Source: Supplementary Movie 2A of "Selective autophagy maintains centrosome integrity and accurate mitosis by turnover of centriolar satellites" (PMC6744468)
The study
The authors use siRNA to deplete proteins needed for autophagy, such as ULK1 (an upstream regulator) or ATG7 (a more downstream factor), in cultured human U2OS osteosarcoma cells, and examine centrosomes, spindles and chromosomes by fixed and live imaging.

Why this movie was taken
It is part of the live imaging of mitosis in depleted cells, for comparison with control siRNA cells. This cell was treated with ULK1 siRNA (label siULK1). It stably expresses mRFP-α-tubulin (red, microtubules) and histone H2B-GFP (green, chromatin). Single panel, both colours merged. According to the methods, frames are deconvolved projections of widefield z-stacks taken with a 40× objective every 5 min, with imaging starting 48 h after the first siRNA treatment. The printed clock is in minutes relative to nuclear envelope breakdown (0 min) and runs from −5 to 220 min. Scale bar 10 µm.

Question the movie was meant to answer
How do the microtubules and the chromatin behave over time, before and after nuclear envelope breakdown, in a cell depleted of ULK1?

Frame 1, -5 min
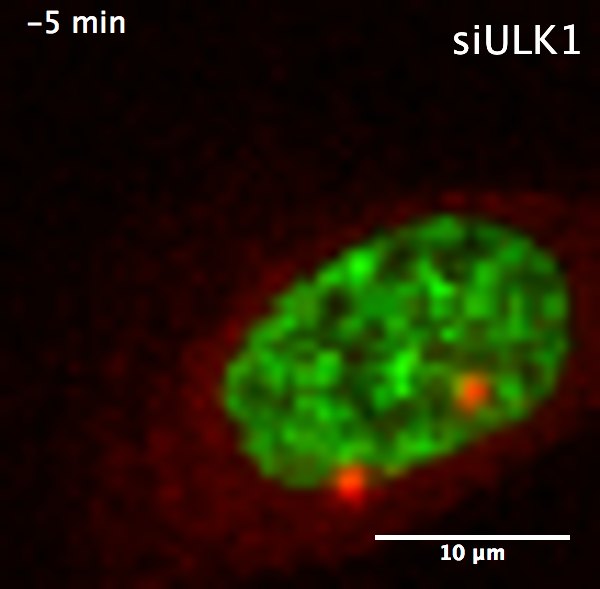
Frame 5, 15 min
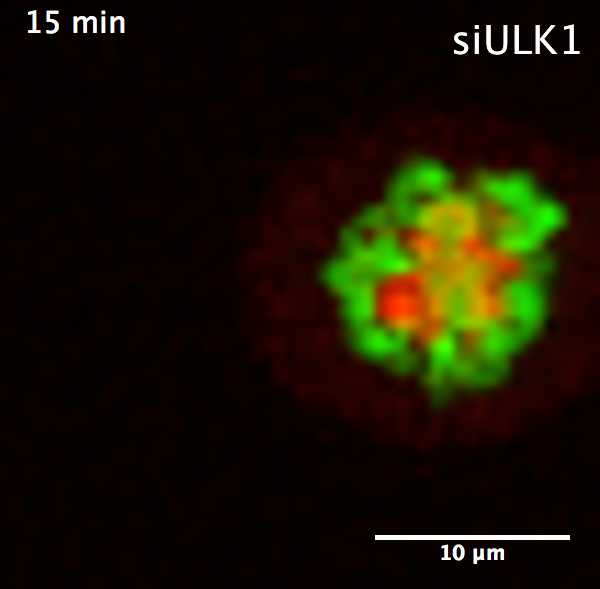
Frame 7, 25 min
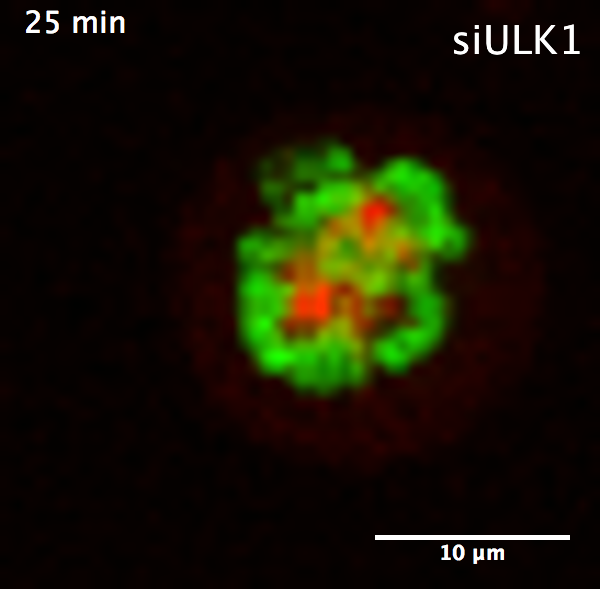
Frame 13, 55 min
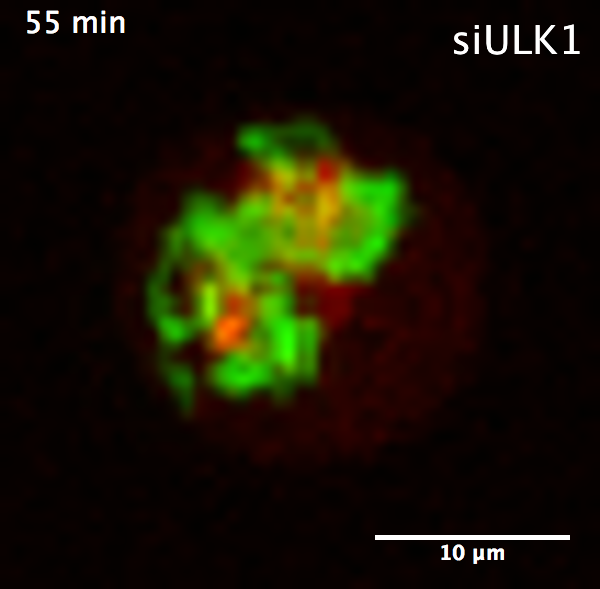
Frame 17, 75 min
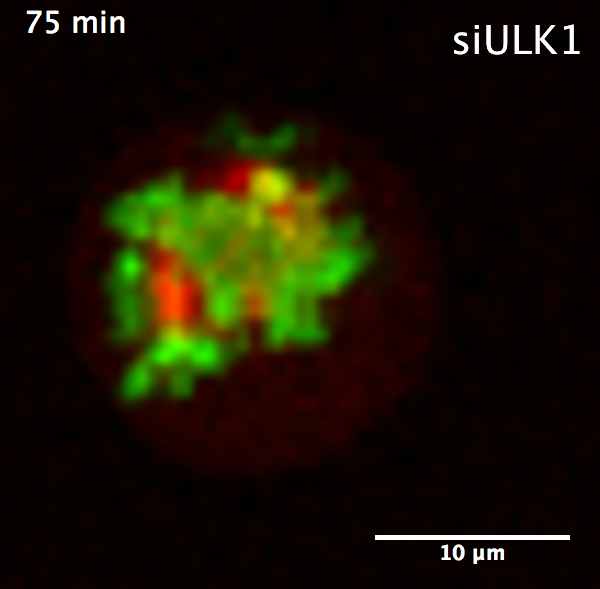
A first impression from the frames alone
One of the two prophase foci loses its compact form at envelope breakdown while the other stays tight. Seen: both foci are compact at -5 min. At 0 min the nuclear-edge focus is still a sharp spot, but the one over the nucleus has become a diffuse patch. It is an elongated bar at 5 min and spreads into several arms at 10-15 min. Inference: the two poles may differ from the start, for example in mother or daughter centriole age, amount of pericentriolar material or cohesion. The extra pole may then descend from the weaker one. This would place the defect before the long arrest, so arrest-induced fragmentation would not be its first cause. Microtubules growing into the chromatin space could also blur that focus.

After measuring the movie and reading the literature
One of two spindle poles blurs first
In one ULK1-depleted cell, one of the two spindle poles briefly smears as the nucleus opens and sharpens again five minutes later, before the spindle becomes disordered; the one control cell shows a similar smear earlier and divides normally, and the paper already reports that one or both poles fragment at this stage.

What cannot be tested comes first. There is one cell per condition, no centrosome or age marker, and 5-min sampling. Which centriole is older, and which centrosome makes the third pole, cannot be decided. The third pole is clear only near 105 min and cannot be followed back through 45-80 min.

The reader saw one tubulin focus turn diffuse at envelope breakdown beside a sharp one. At 0 min this is real: 62x35 px and amplitude 91, against 35x30 px and 187; five minutes earlier they matched. Even blurring would give a rounder spot and nearby chromatin is sharp, so plain defocus is unlikely.

The description goes too far in two ways. The blurred focus recovers to amplitude 195 at 5 min, with an arm attached. Its partner does not stay tight throughout: it stretches at 10 min and broadens at 15 min, although it is compact again at 45-50 min. Whether the blurred focus lost tubulin is unsettled: fitted flux is equal, but aperture flux falls about 12%.

In the one control cell a focus is stretched and dim at -10 min (60x24 px), and the cell then divides normally. This match is imperfect: at 0 min the control's stretched focus keeps most of its brightness. In the one ATG7-depleted cell the dim focus becomes compact and the bright one breaks into arms. So an early smear need not mark the failing pole. I infer that it is mainly an aster rearranging (about 60%); a first step of fragmentation remains possible (about 30%).

I then counted tubulin maxima. The control has two in every frame to 40 min. The ULK1-depleted cell has three at 5 min and four at 15 min, but one or two at 20-25 min and two at 45-50 min. The ATG7-depleted cell exceeds two early only at the lenient setting. Disorder therefore starts by 15 min in this siULK1 cell, before the roughly 1 h after which arrest fragments centrosomes in RPE1 cells, but early extra foci do not persist and may be chromatin-associated bundles.

The meaningful part is already published. The authors state that after breakdown 'one or both spindle poles rapidly fragmented', and Supplementary Fig. 1B prints this cell, including 0 min. Their centrin data support PCM fragmentation with negligible disengagement, and aster regrowth is unchanged. The nearest other paper, on CENP-W, shows later pole break-up. What is left as new is a one-frame asymmetry in one cell.

A caution: the scale bars of Movies 2A and 2B disagree, 195 and 147 px for 10 µm on identical pixels.

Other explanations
(a) The 0 min blur is the first step of true fragmentation of that centrosome: about 30%. For: the arms at 5-15 min are on that side; aperture flux falls; no 0 min match in the control. Against: recovery at 5 min; in siATG7 the initially sharp pole breaks.
(b) Defocus or motion smear: about 10%. For: its axis (about 102 deg) is near the later vertical movement. Against: anisotropic, neighbour unaffected, chromatin sharp.
(c) Centriole age selects the failing pole: untested; no age marker.
(d) Extra foci at 5-20 min are chromatin or kinetochore microtubule bundles, not pole fragments: about 30%, as the alternative to (2). For: reversible count; no centrosome marker.
(e) Third pole from later traction-driven splitting: possible. A lower-right spot at 15 and 35 min is not traceable at 45-80 min; a third pole is clear only near 105 min.
Rivals a, b and (1) concern the 0 min blur; d and (2) the later arms.

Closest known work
Nearest: PMC6744468 (source; key passages and figures opened): same cell, same event. Left as new: only the description of a one-frame asymmetry at 0 min in one cell, which is not a finding by itself.
PMC4198083 (CENP-W; passages read): live HeLa, same marker types; bipolar spindles gain an extra pole, often acentriolar, microtubule-dependent. Differs: after a bipolar spindle (about 36 min in the example), other protein.
PMC5474744 (passages read): arrest-induced PCM fragmentation in RPE1, significant from 1 h; here disorder is seen by 15 min.
PMC11252449 (passages read): old centrosomes hold about 7-10% more pericentrin and gamma-tubulin in prophase RPE1 and nucleate more microtubules; fragmentation not covered in what I read.
PMC6073210 (opening only): ADD1 loss, centriole splitting, multipolarity.
Searches on centrosome age of the failing pole and on autophagy with one-sided fragmentation found no direct test; open papers only.

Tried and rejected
Lasting loss of compactness: rejected (amplitude 91 to 195 in 5 min). Even defocus: disfavoured by blur simulation. Early dimness predicting the failing pole: contradicted in 1 of 1 siATG7 cell. Control free of any smear: rejected, though its clear smear is at -10, not 0 min. Persistent extra foci from 5 min: not supported, counts return to 2. Third-pole tracing by eye: broken at 45-80 min. Gaussian fits in crowded frames and on edge backgrounds failed and were ignored; a fourth maximum in siATG7 frame 12 is the authors' arrow.

